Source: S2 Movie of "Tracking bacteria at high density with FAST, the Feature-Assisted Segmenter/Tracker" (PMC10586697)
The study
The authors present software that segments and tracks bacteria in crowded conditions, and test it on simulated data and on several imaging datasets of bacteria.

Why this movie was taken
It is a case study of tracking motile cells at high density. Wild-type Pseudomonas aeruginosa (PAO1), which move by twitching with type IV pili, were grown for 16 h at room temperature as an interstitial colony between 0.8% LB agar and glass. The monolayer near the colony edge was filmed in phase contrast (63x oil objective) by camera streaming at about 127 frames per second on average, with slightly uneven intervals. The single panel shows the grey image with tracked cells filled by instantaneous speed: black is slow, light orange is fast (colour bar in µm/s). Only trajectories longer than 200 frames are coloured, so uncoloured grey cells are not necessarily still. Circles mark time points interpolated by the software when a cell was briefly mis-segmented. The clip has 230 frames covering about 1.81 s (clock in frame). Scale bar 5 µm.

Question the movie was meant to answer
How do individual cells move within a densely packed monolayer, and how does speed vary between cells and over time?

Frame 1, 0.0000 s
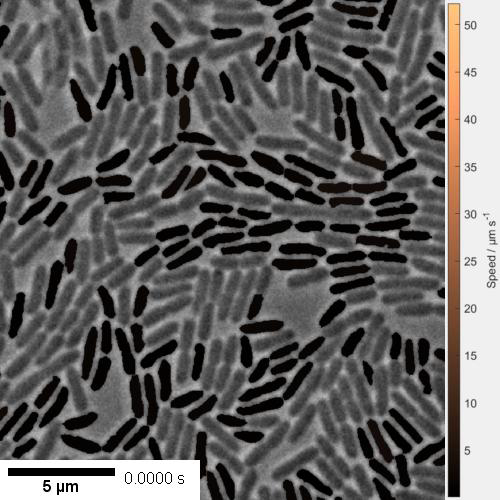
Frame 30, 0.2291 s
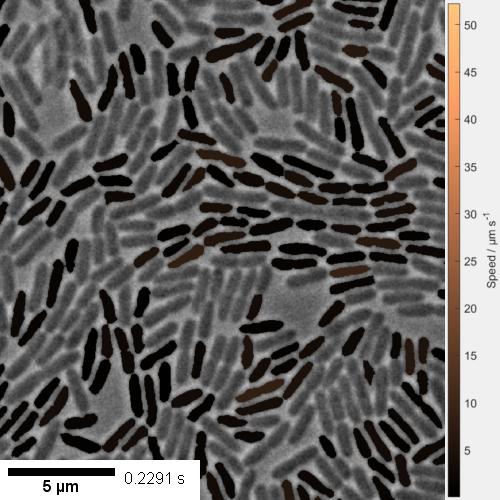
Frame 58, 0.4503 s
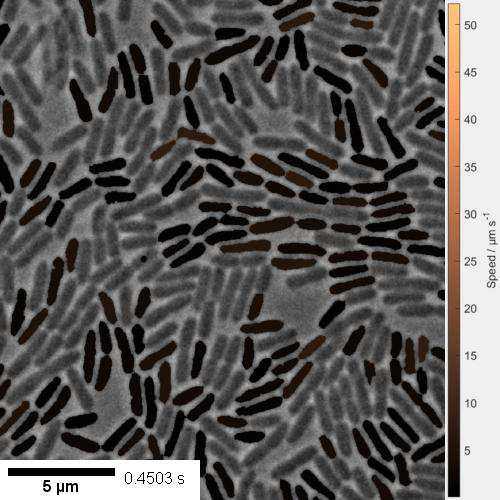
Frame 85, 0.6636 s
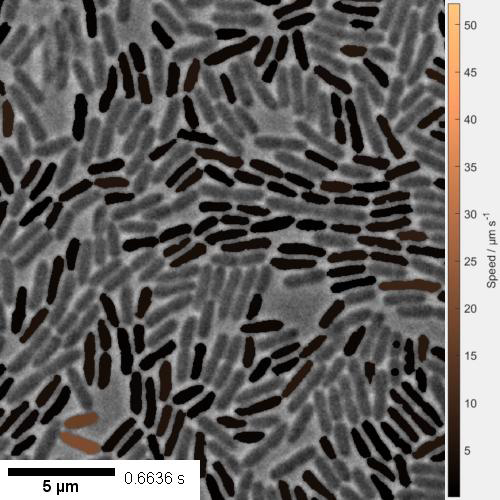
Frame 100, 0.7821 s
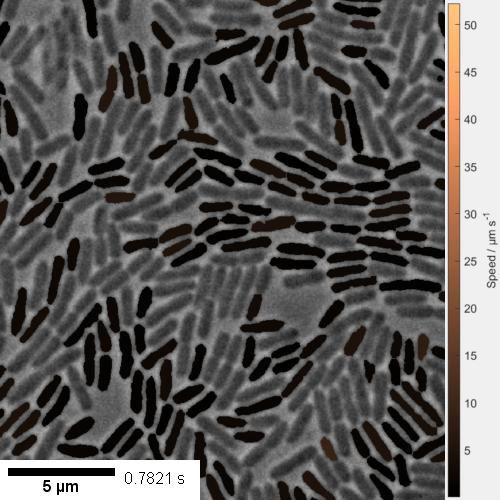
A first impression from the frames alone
One rod backs up about 1.1 µm in repeated same-direction steps against the flow of its neighbours. Steps near 0.30, 1.03–1.07 and before 1.60 s all go the same way along the axis, with pauses between, while nearby rows creep the other way. Keeping direction across pauses suggests a persistent pulling pole with stick-slip loading rather than random kicks. Similar step sizes could reflect pilus bond strength or the spacing of contacts along neighbours. Passive dragging by an untracked cell remains possible.

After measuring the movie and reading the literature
One bacterium inches backward in bursts through crowd
In a packed sheet of twitching bacteria, one unusually long cell moved about 1.1 micrometres in one direction within 1.8 seconds through four bursts of unequal size, while the rows below crept the other way and the cells above shifted slightly in its direction; what drove it was not seen.

What cannot be known comes first. The film has no pilus label, pole marker, mutant or longer track, so a persistent pulling pole is untested. One timing test also went against the simplest version, that this cell moved and dragged its neighbour: at 1.05 s the rod above reached mid-step about one frame before it.

The movement itself is real. In a crowded sheet of Pseudomonas aeruginosa, one long rod on the upper side of a lengthwise band moved about 1.1 µm up and left in 1.8 s. Two tracking methods agree and raw crops show its surrounding gaps change. It was the largest net axial mover of 116 well-tracked cells; the median was 0.195 µm. It moved in four bursts, of 0.19, 0.11, 0.33 and 0.30 µm, all the same way, the last a ramp rather than a jump. It is the only one of 116 cells with this pattern.

Two parts of the suggested mechanism fail. The bursts are not of similar size, and slow creep before them ranges from 0.46 down to 0.03 µm/s, so steady loading before release is not seen. 'Against its neighbours' is half right: of 12 fitted neighbours, 8 went the other way, 3 went the same way by 0.22 to 0.29 µm, and 1 barely moved.

I favour self-driven twitching at about 55%. The rod moved some four times farther than any same-way neighbour, and the gap behind its tail opened from 0.47 to 1.29 µm at the third burst, so it was not pushed from behind. Passive sliding or squeezing stays at about 35%. At 0.30 s several rods also shifted or slowed beyond their usual range, and at 1.05 s the upper rod moved first, by about a quarter as much.

Constant direction across the population is not established. With local flow removed, consecutive steps agreed 12 times and disagreed 3; without this cell, 9 and 3, of which three agreements belong to one co-moving band.

The source paper reports slingshot-like bursts and plots scalar speed and velocity distributions, not direction of successive bursts or relative motion. Slingshots and pulls, release of opposed pili and persistent forward twitching are known in isolated cells. What remains is one well-resolved example in a crowd. The other movie opened runs at about 2 s per frame and cannot test it. The full 750-frame tracks could.

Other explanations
1. Passive motion by contact, shear or squeezing from neighbours (about 35%). For: the rod sits between regions sliding opposite ways; at 1.05 s 'top' shifts -0.07 to -0.09 µm and leads by about one frame; at 0.30 s top (-0.028) and I (-0.012) shift below all their baseline values, and A (-0.008), D, F, G38, K and E lie in the lowest 0-6% of theirs, so something moved or slowed many rods at once. Against: none moved nearly as far; the 0.53 s move has no same-direction companion outside its 5-95% baseline range; the rear gap opens. A one-frame lead is at the time resolution and contact at the tip may begin before the cell's midpoint. 

2. Release of an opposing pilus (slingshot) rather than slip of a leading pilus: compatible with the main account, not separable here. The single-frame part at 0.30 s fits release, the late ramp fits a pull. 

3. Segmentation or tracking artefact (below 3%): two trackers and raw gaps agree. H's apparent -0.12 µm at about frame 44 coincides with it becoming coloured and is not used. 

4. Flagellar push or an unseen cell (about 7%): not excluded. 

5. Drift (below 1%): 0.05 µm overall.

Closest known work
Nearest: PMC10586697 (source, opened). Same movie and same kind of burst. Left as new: the axial position record of one cell, showing four bursts in one direction, and its neighbours' motion. 

PMC4263163 (opened in passages): solitary P. aeruginosa alternate slow pulls and fast slingshots; slingshots are more likely than pulls to change direction. Differs: isolated cells, slower imaging; here the bursts keep direction. 

PMC5385500 (opened in passages): model and 10 fps data; jumps when one of two tense, near-antiparallel pili lets go; polarised pili give persistent motion. Differs: no neighbours. 

PMC10519157 (opened in passages): isolated cells between agarose and glass twitch persistently and reverse spontaneously or on collision; already accounts for fixed direction. Differs: isolated cells, 5-minute tracks. 

PMC11868832 (opened in passages): collisions and colony edge in pilU mutants; no sub-second steps. 

PMC8132470: seen only in a search, not opened.

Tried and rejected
Direction persistence in the population, the test named in the finding. Raw: 47 axial steps above 0.08 µm in 36 of 116 cells; 7 cells had two or more, 6 of them one-directional; in single-step cells the step agreed with the rest of the displacement in 18 of 29. After subtracting local flow: 55 steps, 10 multi-step cells, consecutive steps same direction 12, opposite 3; without the target 9 and 3, and three of the 9 come from rods 35, 36 and 38 of one band, stepping together near frames 112-116. At 0.10 µm it is 6 and 2, or 3 and 2 without the target. A leaning, not a demonstrated rule; cell 22 stepped both ways. Steps detected across the cell axis, a check on noise, were 11 against 52 along it at 0.08 µm. 

Equal step size and steady loading creep: rejected. 

Neighbour dragging by the cell: not kept, because 'top' leads by about one frame. 

Recoil of lower neighbours: B moved +0.053 µm at 1.05 s, above its baseline range (+0.097 in the step fit, which includes creep, midpoint 136.25), but not at 0.30 or 0.53 s; not consistent. 

A first grey threshold for neighbour fits failed and was replaced.

